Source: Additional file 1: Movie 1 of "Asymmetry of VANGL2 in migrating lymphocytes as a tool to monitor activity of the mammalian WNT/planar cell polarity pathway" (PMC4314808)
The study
The authors work with MEC1, a human B cell line derived from a patient with chronic lymphocytic leukaemia. They use live imaging to study cell behaviour and the WNT/planar cell polarity pathway in single cultured cells.

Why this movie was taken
It is part of the basic description of the cell model, before the experiments with tagged polarity proteins. Cells were stained with CellTracker Red CMTPX, a dye that labels living cells so that software can track them (red), and placed on glass coated with human plasma fibronectin. The red signal is overlaid on what appears to be a grey transmitted-light image. It is a single panel, filmed by confocal time-lapse microscopy. No drug or chemokine is mentioned for this movie. The methods give one image every 20–40 s for time-lapse work in general; the exact interval here is not stated, and there is no clock or scale bar in the frames seen. The paper gives cell size as about 15–20 µm.

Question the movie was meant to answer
What shapes do these cells take on this surface, and what, if anything, changes in their shape and position over time?

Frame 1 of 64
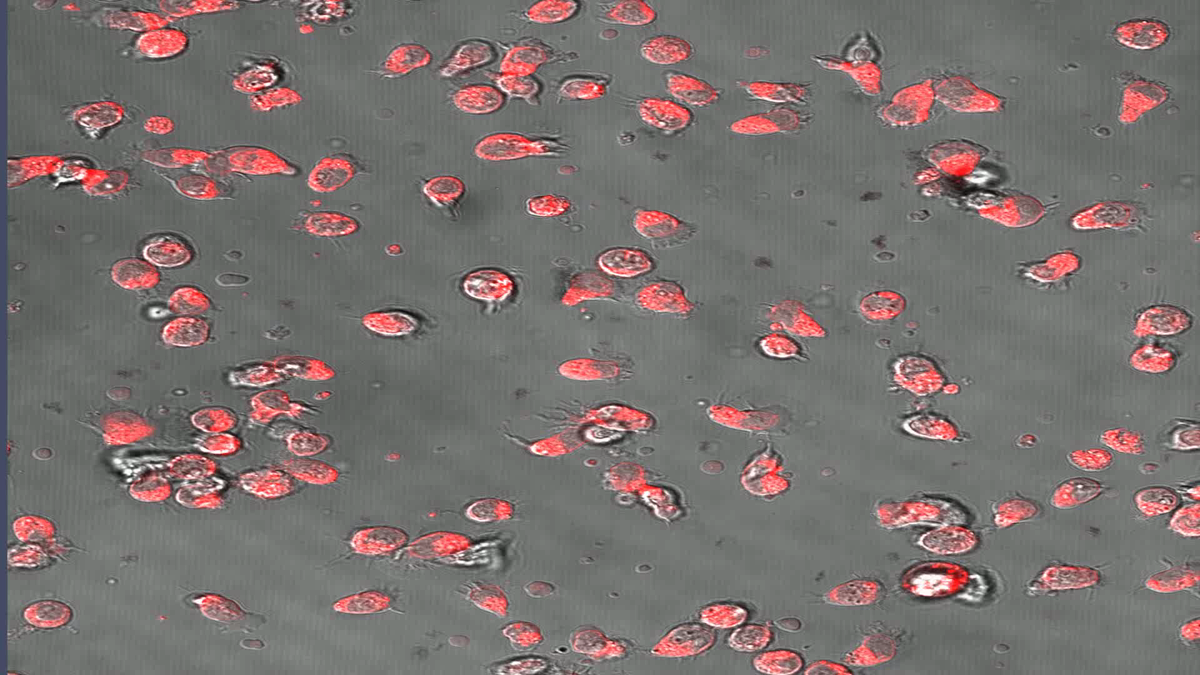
MEC1 cells are leukaemic B lymphocytes that grip fibronectin, probably through β1 integrins such as α4β1, as lymphoid cells do elsewhere. Integrin contacts anchor the actin cortex to the surface. Actin polymerisation can then push one side outward while myosin II contracts the other, so a round cell can break symmetry, form a front and a rear (often a narrow uropod in lymphocytes), and crawl. The movie asks which shapes the cells adopt without an added chemokine, and whether those shapes last or carry the cells anywhere.

The population is already mixed. Some cells are nearly round, singly or in pairs, with little spreading. Others are elongated, pear-shaped or wedge-shaped, with fine hair-like extensions gathered at one end, so they have a morphological axis. Those hairs could be exploring filopodia or retraction fibres left at a trailing edge; one still cannot tell front from rear. CellTracker fills the cell bodies unevenly, often crowding to one side of a dimmer, rounded region that is probably the nucleus. Several cells touch or pile up in clusters, and the bright-rimmed ones probably sit higher and adhere less. Small rounded bodies between cells may be fragments or debris. The long axes share no obvious common direction, but movement cannot yet be judged.

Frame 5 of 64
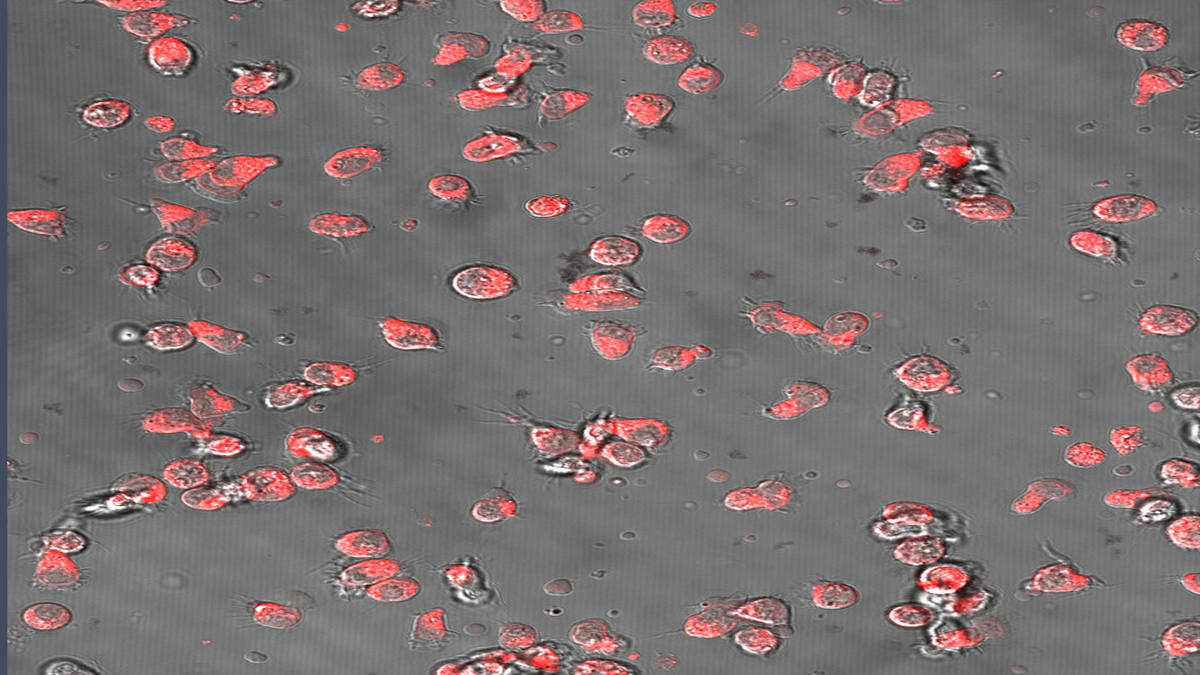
Some MEC1 cells are now clearly crawling. Fixed specks of debris hold their place while the cells travel in different directions, so this is active, individual motility without an applied chemokine gradient.

The movement settles the front–rear question for several cells. An elongated cell near the centre advances about one body length with its dim, probably nuclear, end and hair fringe leading. Its narrow, CellTracker-rich end trails, which fits a lymphocyte-type uropod. A smaller neighbour travels roughly two lengths the opposite way, dragging a dye-filled knob. In these cells the leading hairs look more like filopodia than retraction fibres. Actin probably extends the front while myosin II squeezes cytoplasm and organelles rearward.

Polarity is also labile. One fringed cell withdraws its fringe, rounds up and stays put, whereas a round cell elongates while moving into contact with a neighbour. Another swings its axis to a new direction. Several round cells stay where they were, so shape and motility appear linked.

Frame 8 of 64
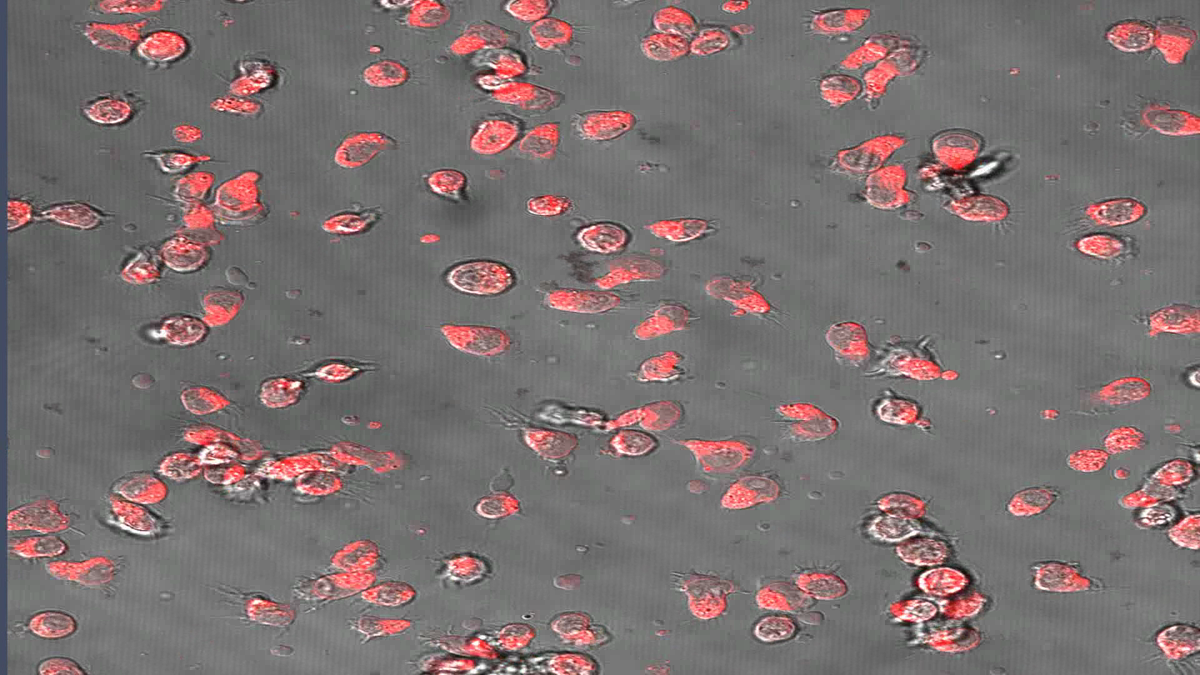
Individual MEC1 cells are now switching between resting and crawling shapes. A round cell above the central group breaks symmetry: it puts out a small knob, loses it as a point appears on the opposite side, then lengthens with its CellTracker-rich cytoplasm at one end and a dim, fringed end at the other. Polarity thus seems to waver before one front wins, probably as actin protrusion and myosin II contraction compete around the cortex.

A curved cell nearby pinches into two lobes joined by a narrow waist. The newer lobe then enlarges and becomes the broad, dim end, as if cell body and nucleus were squeezed into it. Lymphocytes elsewhere crawl through similar constrictions.

Contacts are temporary: a touching pair parts, and one cell leaves the central cluster and spreads as a broad wedge. The departing pair member trails hairs from its dye-rich rear, so the earlier filopodia reading cannot cover all hairs; these are probably retraction fibres. A large round cell nearby barely changes, again linking roundness with immobility.

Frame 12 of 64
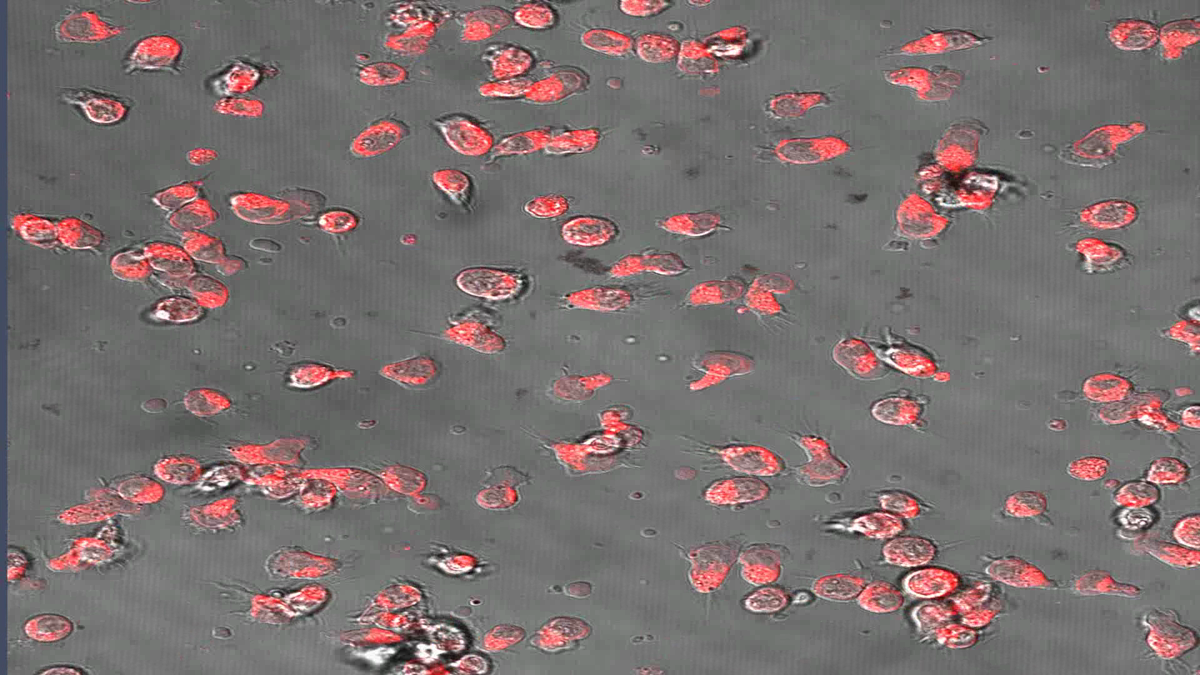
Crawling MEC1 cells are advancing their fronts before their rears fully release. Near the centre, one cell moves about a body length: its broad, dim end goes forward while its CellTracker-rich uropod stretches into a long tail, then shortens and follows. Fibronectin adhesions probably hold the tail until myosin II contraction peels it off.

Fronts can also turn while the rear stays anchored. As a crawling neighbour arrives and touches it, a bent cell swings its dim lobe across to the other side, yet its knobbed, hair-bearing rear remains nearly in place. The contact may have redirected its front, but the timing could be coincidence. Such hairs behave like tethers, whereas a neighbouring cell creeps slowly toward its own fringe.

Contacts still turn over: one member of a separating pair crawls away, while the other joins a nearby clump. The large round cell noted as nearly unchanged now develops hairs on one side without travelling far, so cortical symmetry breaking can precede sustained crawling.

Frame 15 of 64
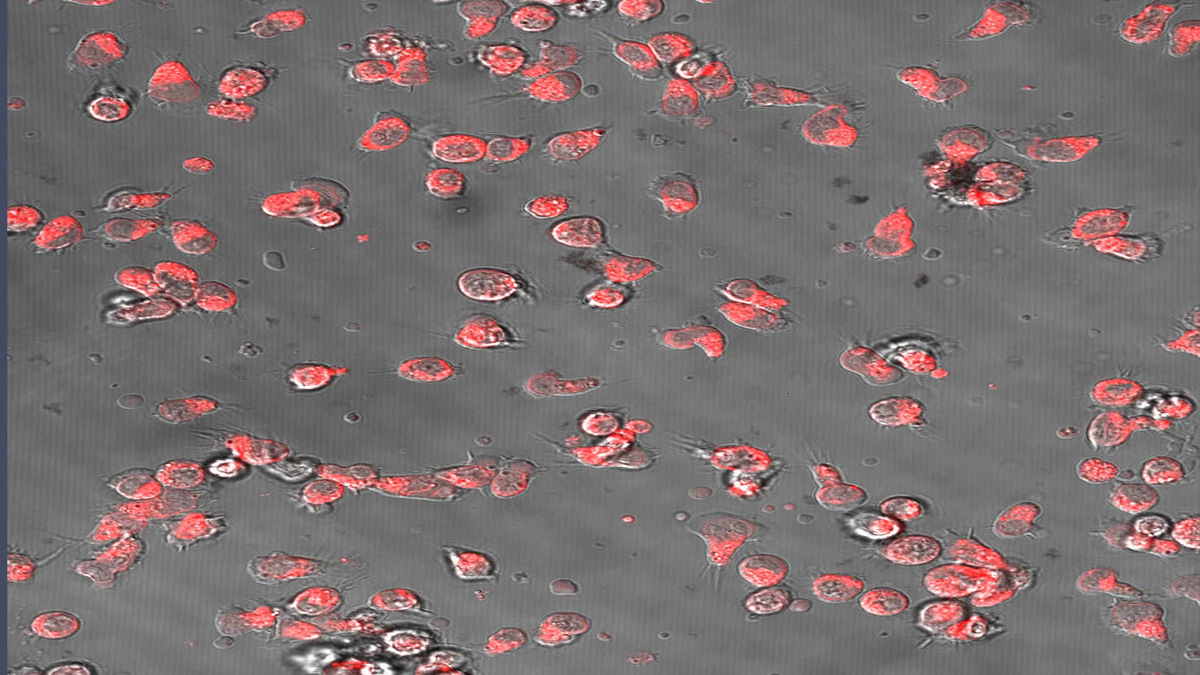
MEC1 cells are both leaving and joining contacts, and direction is set cell by cell. From the cluster on the left, two cells crawl away, dim fringed ends leading and CellTracker-rich ends behind, and a third detaches and rounds up. The four that remain stay in contact. Along the chain below, two elongated cells instead move in file, dye-rich tails drawn out behind, until the leader meets a nearly stationary neighbour. They may be following each other's contacts or tracks, but shared direction by chance is possible.

A roundish cell between these groups pushes out a small knob that becomes its broad, dim front within about two frames, probably as a bleb or actin-driven lobe is stabilised by adhesion.

Polarity does not guarantee travel, which qualifies the earlier link between shape and motility. A knobbed neighbour keeps its tail yet stays put, and a long-haired chain cell retracts its opposite lobe while its dye-rich, hair-bearing end holds, probably anchored.

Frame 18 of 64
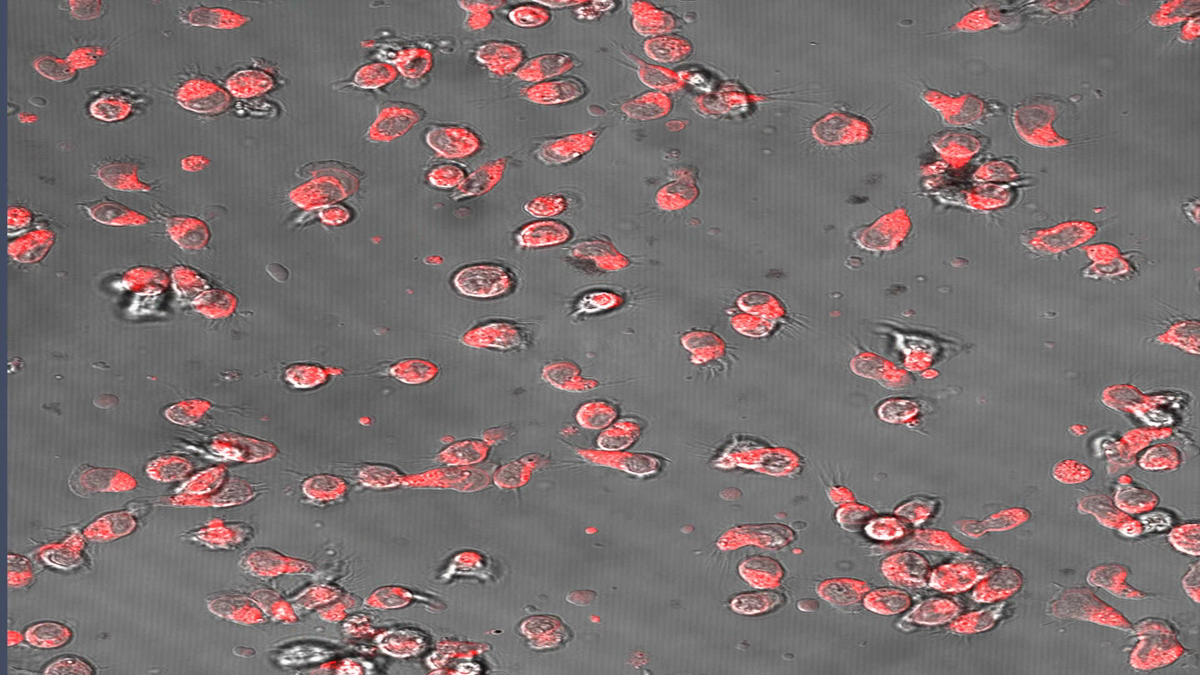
MEC1 cells keep dispersing and regrouping, and one now shows a different kind of front. In the lower-left group, a cell leaves with a broad, thin, nearly hairless veil ahead of its dim body and CellTracker-rich cytoplasm behind. This looks like a lamellipodium, probably built by branched actin, so a hair fringe is not the only leading edge these cells make.

Its flattened neighbour gathers into a dim front and dye-rich tail and heads the opposite way, again with no shared direction. Between them, a bright-rimmed round cell loses its halo and elongates against its neighbours, probably settling into firmer adhesion, as the first note's reading of such rims predicts.

Near the top, a cell crawls into a cluster, trailing long hairs from its dye-rich end; these are probably retraction fibres. Polarity still need not carry a cell anywhere: one keeps its knob and long hairs yet barely moves, and an oval cell pinches into two lobes with only slight displacement.

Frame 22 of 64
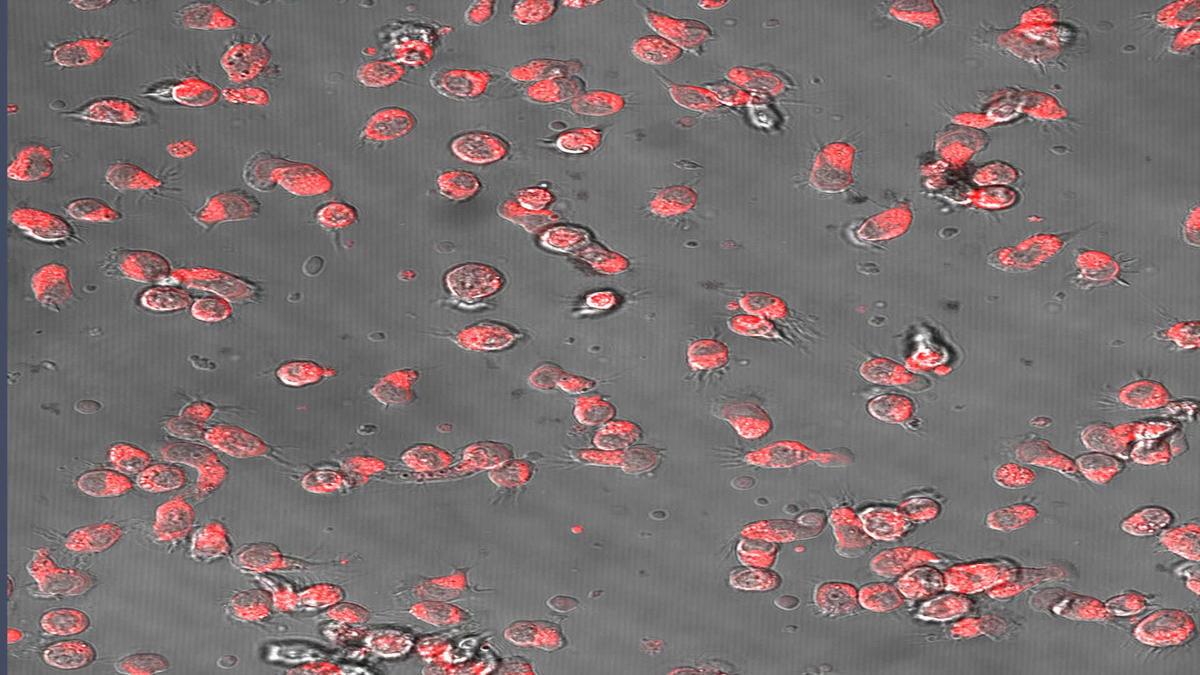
Fronts are being rebuilt in new directions within a few frames. Near the left cluster, a compact cell pushes a dim lobe through a narrow waist. The lobe widens into a fringed, thin-edged front, and the CellTracker-rich rear follows, carrying the cell most of a body length. In the group below, a flat triangular cell swings its dim front from one side to the other, bending into a hook between neighbours while its dye-rich tail lags. Actin protrusion is probably being redirected faster than the old rear can release.

In the left cluster, two cells polarise back to back: fringed, dim fronts extend apart while their dye-rich rears stay in contact. Mutual repulsion could set those opposed axes, but so could chance.

The cell that had set off behind a hairless veil has now lost the veil and stalled, so a broad lamellipodium alone does not ensure sustained travel. The persistent knobbed cell likewise remains in place.

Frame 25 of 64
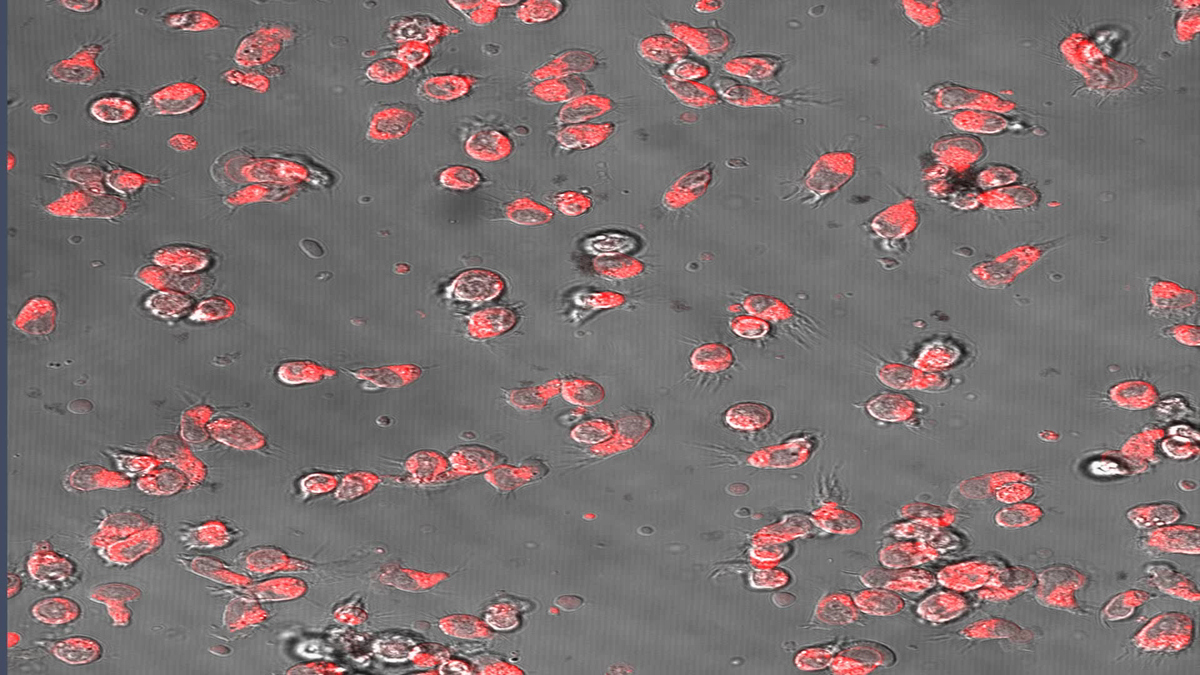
MEC1 cells are resetting polarity during contact as well as while crawling. In the left cluster, the two back-to-back cells have lost that arrangement. One reverses, with CellTracker-rich cytoplasm now on its outer side and a dim lobe pushing inward between its neighbours. The other loses its fringe and gathers into a compact oval above it. Their earlier opposed axes were therefore transient, which weakens the suggestion of mutual repulsion.

Near the centre, a cell with a broad veil rounds up within one frame, and the neighbour below withdraws the long lobe it had just pushed out on the side away from its hairs, while its body and those hairs stay in place. The withdrawn lobe looks like a failed front rather than a released tail. In both cells myosin II contraction, perhaps with weak adhesion at the front, probably outpaced actin protrusion.

In the lower-left group, the hooked cell compacts, then pushes a narrow lobe upward that broadens. Cells above the left cluster converge into clumps, while the knobbed cell still keeps its shape and position.

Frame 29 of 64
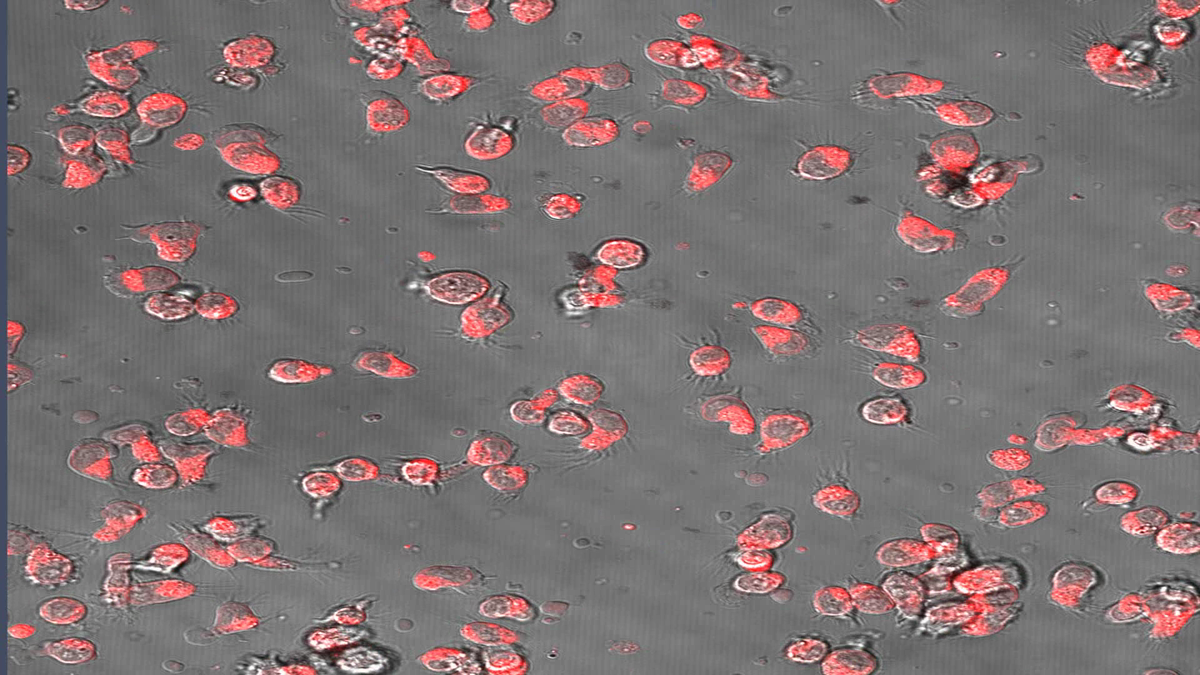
MEC1 cells are moving between a raised, round state and a spread, polarised one. In the trio above the large lower-right cluster, the bright-rimmed upper cell loses its halo, extends processes on both sides, then flattens into a hairy wedge with CellTracker-rich cytoplasm at one corner. Integrin engagement probably lets actin spread its cortex, while the neighbour below draws its dim second lobe into a compact oval.

On the left of the field, a small dye-filled cell does the reverse: flat beside a veiled cell at first, it compacts within about four frames into a smooth, bright-rimmed, hairless ball and parts from its partner, as if adhesion had weakened.

Crawling can also be steady. An elongated cell above the trio advances roughly half a body length with a thin veil leading and hairs behind its dye-rich rear, so veils can accompany sustained travel. By contrast, a round cell freed from a chain creeps toward its long hairs as they shorten, so these may pull as well as tether. The persistent knobbed cell remains in place.

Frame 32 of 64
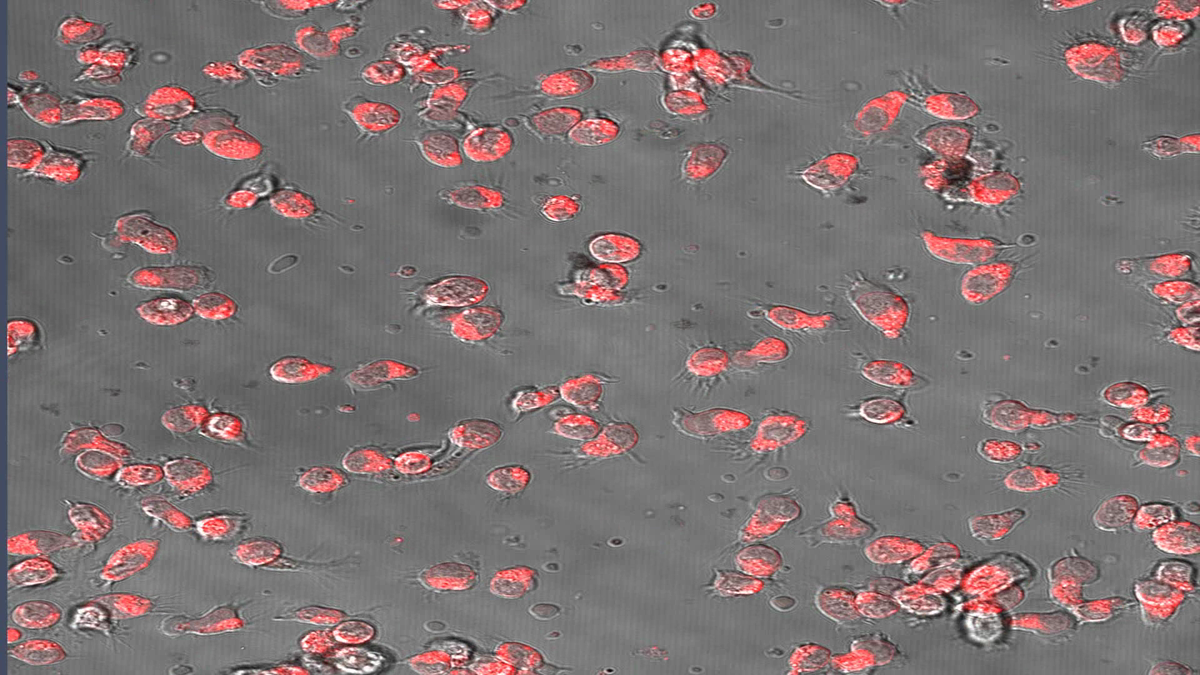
MEC1 cells are exchanging crawlers for stalled cells, so motility here runs in bouts. The elongated cell called steady last time has now stalled: its veil shrinks to a small knob, then disappears, and the body becomes a compact oval beside a neighbour. Meanwhile, the hairy wedge below it builds a fringed, thin-edged front opposite its pointed, CellTracker-rich rear and advances about half a body length. Actin protrusion has probably failed in one and stabilised in the other.

Near the right edge, a long-tailed cell first kinks its dim front without advancing, then rebuilds it as a broad, fringed lobe and pulls away. Its dye-rich tail thins into a beaded strand before the tip comes forward, again suggesting late adhesion release.

A touching pair above the large cluster separates: one member spreads a wedge-shaped front, while the other withdraws its dim lobe and creeps slightly toward its hairy, dye-rich end. Dye distribution alone therefore does not reliably predict direction. The persistent knobbed cell still stays put.

